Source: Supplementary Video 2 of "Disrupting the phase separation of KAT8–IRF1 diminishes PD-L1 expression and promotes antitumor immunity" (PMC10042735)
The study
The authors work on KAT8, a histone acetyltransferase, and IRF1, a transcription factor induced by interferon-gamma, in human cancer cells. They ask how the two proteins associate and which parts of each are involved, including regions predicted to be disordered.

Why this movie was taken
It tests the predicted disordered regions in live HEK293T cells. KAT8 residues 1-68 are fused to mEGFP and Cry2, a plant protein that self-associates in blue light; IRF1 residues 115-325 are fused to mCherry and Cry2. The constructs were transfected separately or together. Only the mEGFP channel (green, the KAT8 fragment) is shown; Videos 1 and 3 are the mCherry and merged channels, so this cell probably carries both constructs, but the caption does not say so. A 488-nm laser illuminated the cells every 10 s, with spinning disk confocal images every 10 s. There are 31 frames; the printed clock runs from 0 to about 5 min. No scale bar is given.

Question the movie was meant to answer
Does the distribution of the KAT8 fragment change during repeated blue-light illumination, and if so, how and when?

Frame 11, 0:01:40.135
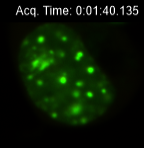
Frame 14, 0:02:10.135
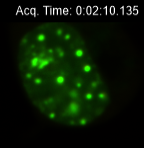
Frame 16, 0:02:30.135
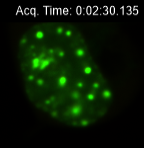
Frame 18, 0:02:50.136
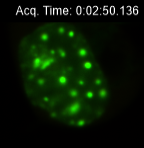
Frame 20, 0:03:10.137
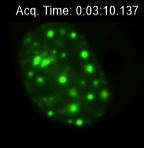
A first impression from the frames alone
Early contacts round up within about 20 s, while late pairs stay two-lobed or turn around each other: possible ageing of the condensates. Seen: the flank dumbbell goes from necked (frame 11) to elliptical (12) to round (13), and another pair at the end opposite the taper is replaced by one droplet between frames 9 and 10. Late in the movie, the doublet at that end changes orientation over frames 25-31 and ends two-lobed, and the central body ends as a necked dumbbell. Inference: the notes blame chromatin caging or overlap in depth, but a time-dependent loss of fluidity or a growing surface skin would give the same shift. Against it, free single droplets stay round late, and one section cannot prove that the late pairs touch. Established: some condensates become less fluid with time, and prolonged Cry2 activation can promote less dynamic assemblies.

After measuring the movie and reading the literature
Late droplet pairs do not show droplet ageing
In one cell nucleus, one pair of light-made protein droplets clearly merges early, but neither of two late pairs is proven to be touching and refusing to merge, so the movie does not show that the droplets harden with time.

The tests that ageing needs (depth stacks to prove contact, relaxation time against size, photobleaching early and late) cannot be run on this movie. It offers one cell and four events. I measured them in the mEGFP channel and in the far less clipped mCherry channel of the same cell.

Early events. The flank pair fuses: it closes from 8.7 to 3.2 px and becomes one round droplet at frame 13, with green signal conserved (9658, 9744) and red 12% lower, within focus noise. It had been a close, turning pair for 40-50 s, though when contact began is unknown, so the reader's 20 s may hold for the last step. The second early pair probably merged between frames 9 and 10, but its green signal is inconsistent afterwards and no neck is seen.

Late events. None of the two is a persistent two-lobed body throughout. The central body is elongated at frames 24-25 (aspect ratio up to 1.34), round at 27-28 in green (1.03, 1.04; red 1.05, 1.13), and elongated again only at 29-31 (1.78). Its late return to round takes 20 s, against 30 s mid-movie. The final dumbbell is 20 s old and still lengthening when the movie stops. Whether its earlier round-ups were fusions is undecided, because signal changes there are about as large as focus noise.

The end doublet turns, becomes unresolved at frames 27-28, and shows two peaks again at 29 in both channels. Lobes change focus separately, which favours droplets passing in depth. Against my reading, their total signal is nearly steady and they never part beyond about 6 px after frame 25, so a stuck pair tumbling as a unit is possible. That would show non-fusion, not a change with time. Droplet steps do shrink after about frame 7, but show no late arrest.

The paper uses this assay only to show light-enhanced condensation, and prints this nucleus at 0-30 s. Its full-length condensates in 143B cells take minutes to become one, with partial bleaching recovery. Barriers to coalescence from chromatin or long-lived bonds, and tunable fluidity of Cry2 condensates, are known ideas.

Conclusion: the shapes are partly as described; the claimed early-late contrast is not established, since one late example was misread and the other has no proven contact. Ageing is untested and unsupported, not excluded.

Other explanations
1. Stuck, non-fusing pair tumbling in and out of the plane, without any change over time: about 20%. FOR: late 2 turns, with steady total signal; late 1 lengthens repeatedly along a similar axis, first at frame 15, that is, mid-movie. AGAINST: contact unproven; lobe focus changes separately.
2. Time-dependent loss of fluidity or a skin: about 5%. FOR: late 2 does not settle as one round droplet in about 60 s; droplets move less after frame 7. AGAINST: late 1's elongation at 24-25 is gone by 27, no slower than mid-movie; the last dumbbell is 20 s old; n = 2 late events. Ageing is not excluded, only unsupported.
3. Chromatin hindering coalescence: a possible contributor to any of the above, untested. Modelled for nucleoli (PMC8613291); no chromatin marker here.
4. A third droplet arriving at late 2 at frame 29 after a real fusion at 27-28: about 5%. It would also speak against ageing. AGAINST: summed signal does not step up clearly.
5. Late droplets larger and so slower: under 5%. Late 2's lobes are no larger than the flank pair's.
6. Saturation or motion smear: under 5%. Red is nearly unclipped and shapes persist over frames, though one lobe moved about 3 px between channels at frame 6.

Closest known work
Nearest: PMC10042735 (source, opened): same proteins, fusion over minutes and partial FRAP in cells, full-length and in other cells; no early-late comparison. 
PMC8613291 (opened): simulations in which chromatin puts a barrier to nucleolar coalescence; it cites Lee et al. for slow coarsening of engineered condensates in the nucleus (not opened). 
PMC11788481 (passages opened): simulations where long-lived sticker bonds arrest fusion; the mechanism a stuck pair would invoke, but no Cry2 and no cell movie. 
PMC11018775 (passages opened): Cry2-based condensates that fuse and recover in FRAP, made more solid by composition; no 5-min ageing in the passages read. 
PMC9156751 (passages opened): in vitro Dhh1 droplets with liquid and arrested populations, ageing followed over 5 days. 
PMC5562165, a lead from memory on optoDroplets, is not in the open collection. 
What is left as new: nothing established; only an untested possibility for one late pair.

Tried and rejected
Same neck test for early and late pairs: it sees the early pair at frames 5-10 but misses visibly unequal lobes (green frame 11, late frames 25-26), so a missing valley is not evidence of fusion. Flux null: three droplets tracked well; two tracks near the nuclear end jumped and were discarded; noise is too large to prove or deny fusion of the central body. Two-Gaussian fits of the central body overfit because of clipping; aspect ratio was used instead. Forced fits at frames 27-28 of the end doublet are unreliable. Automatic close-pair counts gave false pairs inside clipped droplets late, so no early-late contact statistics. Mobility shows no late arrest but cannot measure internal fluidity.

